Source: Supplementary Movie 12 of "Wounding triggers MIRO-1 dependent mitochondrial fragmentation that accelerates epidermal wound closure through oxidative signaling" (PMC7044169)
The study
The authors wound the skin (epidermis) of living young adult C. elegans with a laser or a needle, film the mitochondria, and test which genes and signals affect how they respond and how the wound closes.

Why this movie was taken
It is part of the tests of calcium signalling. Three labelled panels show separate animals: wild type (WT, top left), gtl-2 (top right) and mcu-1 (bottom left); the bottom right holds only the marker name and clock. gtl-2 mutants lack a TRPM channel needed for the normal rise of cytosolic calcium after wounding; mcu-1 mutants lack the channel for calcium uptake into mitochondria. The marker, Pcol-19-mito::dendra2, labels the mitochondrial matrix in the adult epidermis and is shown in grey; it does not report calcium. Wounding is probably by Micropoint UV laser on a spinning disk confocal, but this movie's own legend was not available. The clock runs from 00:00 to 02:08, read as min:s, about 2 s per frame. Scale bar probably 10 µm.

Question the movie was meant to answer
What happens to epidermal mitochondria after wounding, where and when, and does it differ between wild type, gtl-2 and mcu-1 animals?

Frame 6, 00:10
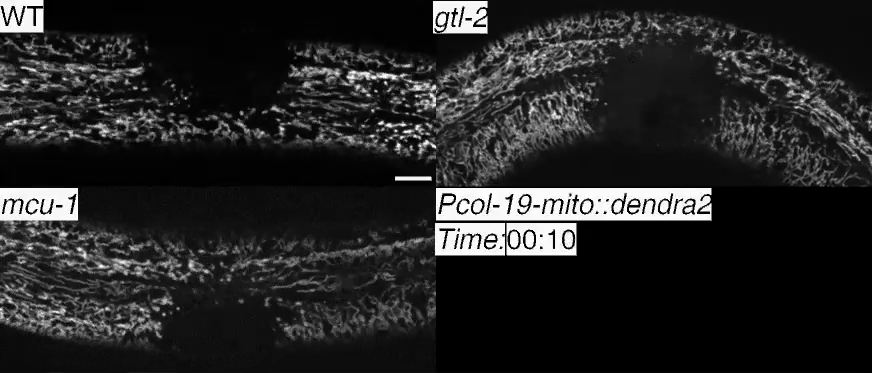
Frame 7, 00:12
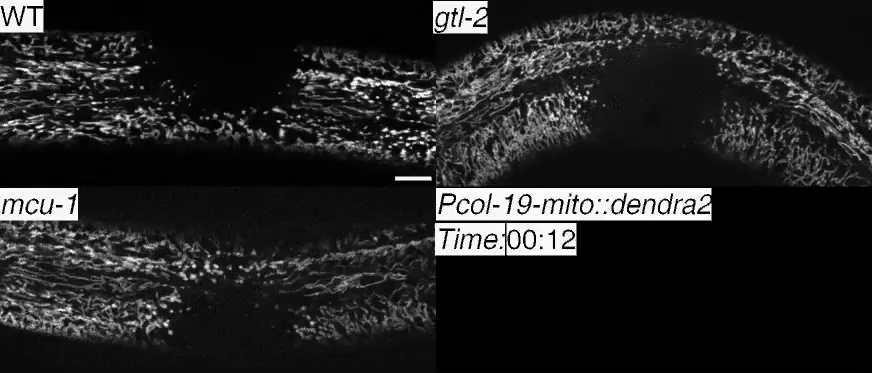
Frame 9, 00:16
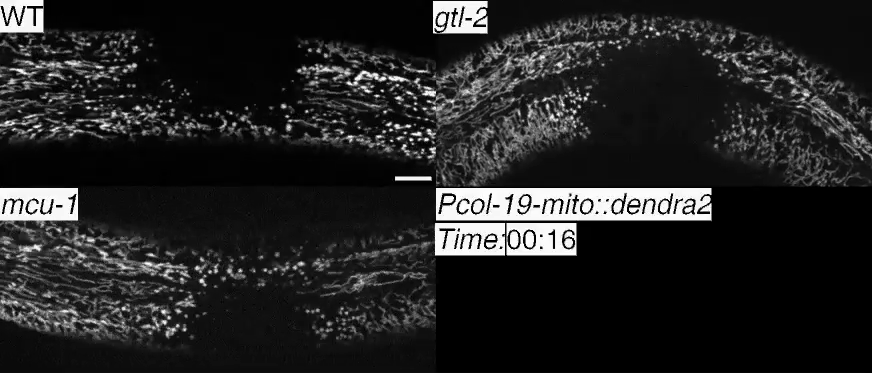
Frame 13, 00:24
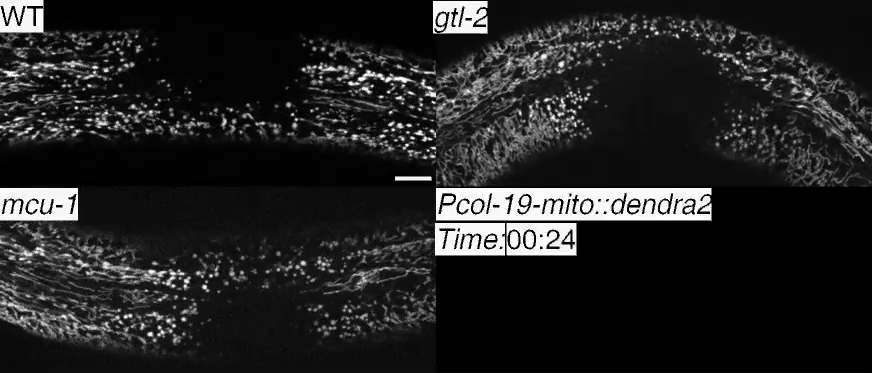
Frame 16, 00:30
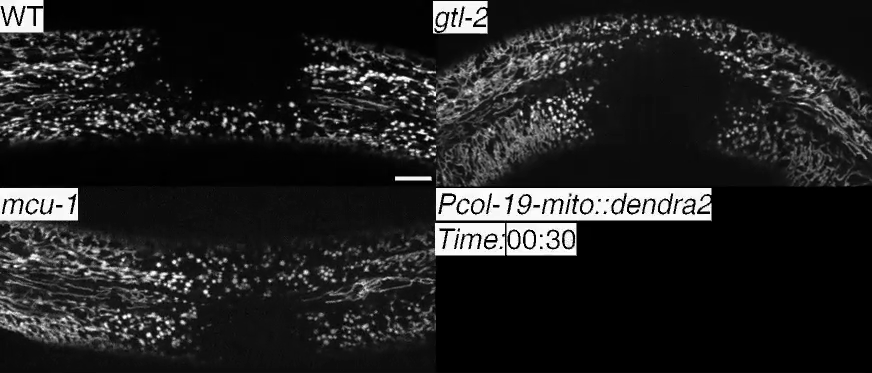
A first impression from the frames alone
Distant fragmentation runs at two very different speeds: under 2 s in wild type, a 1-2 um/s front in mcu-1. Seen: wild-type mitochondria tens of micrometres from the wound are already beaded in the first post-wound frame, while in mcu-1 the punctate zone grows outward between 00:12 and 00:46. Known: buffered calcium diffuses slowly in cytoplasm, so a response within one 2 s frame suggests a regenerative wave, electrical or ion signal, or stretch. Inference: either MCU-1 sets the speed but not the final reach, with mcu-1 mitochondria awaiting a slower trigger, or the wild-type recoil adds a mechanical trigger. The background predicts a yes/no difference between genotypes, not a delay. Caveat: the wild-type flank that responds first already looked brighter and clumpier before wounding.

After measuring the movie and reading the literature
Fragmentation speed differs by wound side, not shown by genotype
After a laser wound in worm skin, one remote patch of mitochondria in the one wild-type animal shown was beaded within the first 2-second frame, but the rest of that animal broke up over several to about 16 seconds, and one of the two sides of the one mcu-1 mutant kept the same pace, so these films do not show that the mutant is slower.

The claim needs three tests: replicate mcu-1 animals, matched wounds and a calcium or voltage signal. None can be run on these movies. The one comparison that can be run came out against it.

After wounding, tubular mitochondria in the worm's skin round up and break. The first reader saw this happen at once far from the wound in wild type, and as a slow front in mcu-1, which lacks the mitochondrial calcium uniporter. When I carried the measuring zones along with the moving tissue, the left flank of the wild type reached half of its change at 4, 2-10 and 14-16 s with distance. The right flank of mcu-1 did so at 2-4, 4-6 and 16-18 s: the same pace. Only the left mcu-1 flank lagged, at 32-38 and 20-28 s in the farther zones. So 1 of 2 flanks, in one mutant animal, supports a delay.

The rapid wild-type event is seen. A patch at the far right changes from network to beads in the first post-wound frame, while mitochondria between it and the wound stay tubular for several frames. It rises over five frames and stays sharp. However, it is one patch in 1 of 14 flanks, its later measured value falls, its automatic timing depends on edge placement, and a shift of optical plane is not excluded.

Other movies show that flanks of one animal can differ. In a second wild type (Movie 5) the right flank responds at once near the wound and the left in 8-18 s; a miro-1 EF-hand mutant shows the same split. Movie 2 is not a replicate: it matches this wild-type panel at 0.91, against 0.32 and 0.34 for the mutants, although the two are labelled with different markers. Recoil does not sort the flanks: some fast ones moved about 1 um and some slow ones 6-10 um. Wound size could not be measured reliably.

The paper reports final reach, with mcu-1 like wild type and gtl-2 shorter, and 'seconds'. The figures that I viewed show stills and distances, not speed. In fly laser wounds, torn membranes admit calcium within milliseconds before it spreads. A similar overlay of immediate damage and slower signal is my inference; the cause here is untested.

I conclude that timing is uneven between flanks within single animals, in the few examined, and that a speed role for MCU-1 is not supported.

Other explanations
(1) MCU-1 sets speed but not reach, about 7%: for, mcu-1 left; against, mcu-1 right equals WT left; n = 1 animal; wounds unmatched. (2) Stretch or recoil alone, about 10%: for, WT flanks moved 5-6 um in the first interval; against, mcu-1 right moved 6.1 um without a remote patch, EF-hand left moved about 10 um and was slow, while the fast right flanks of EF-hand and Movie 5 moved only 1.1 um. (3) Wound size: the threshold void in f6 is about 764 um2 WT, 748 EF-hand, 366 gtl-2, 141 mcu-1; but Movie 5, with a fast flank, measures 78, because haze fills the wound, so the measure is unreliable and neither supports nor excludes this. (4) Optical-plane shift making a dense patch look beaded, about 15% for the patch only. (5) Regenerative calcium or electrical wave, about 8%: no calcium was imaged; the patch responding before intervening tissue does not look like a simple wave. Rivals may overlap with the main account.

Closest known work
Nearest opened: PMC7044169 (source; passages and figures): same animals, final distance and 'seconds', normal reach in mcu-1; left over is only the uneven timing between flanks and the single remote patch. PMC8476025 (opened, passages): fly laser wounds, cavitation tears membranes and calcium enters within milliseconds, then spreads in seconds; same immediate-plus-spreading pattern, no mitochondrial shape. PMC7225088 (opened, passages): fly embryo wounds cause no major mitochondrial shape change. PMC3629559: search result only, fly calcium flash travelling as a wave. PMC4197410 (mcu-1 wounding): could not be opened. The searches listed no paper on fragmentation speed in mcu-1; they cover open papers only.

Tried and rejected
Hessian blob index: too weak, caught little of the visible patch. Fixed distance bins: edges hand-placed and tissue moves up to about 10 um, so superseded by moving bins, which weakened the mcu-1 delay to one flank. Linear versus square-root front fit: not run, too few reliable distances. First displacement script failed, rerun. Void area as wound size: rejected because haze corrupts it. Not possible here: more mcu-1 animals, matched wounds, faster frames, calcium imaging.

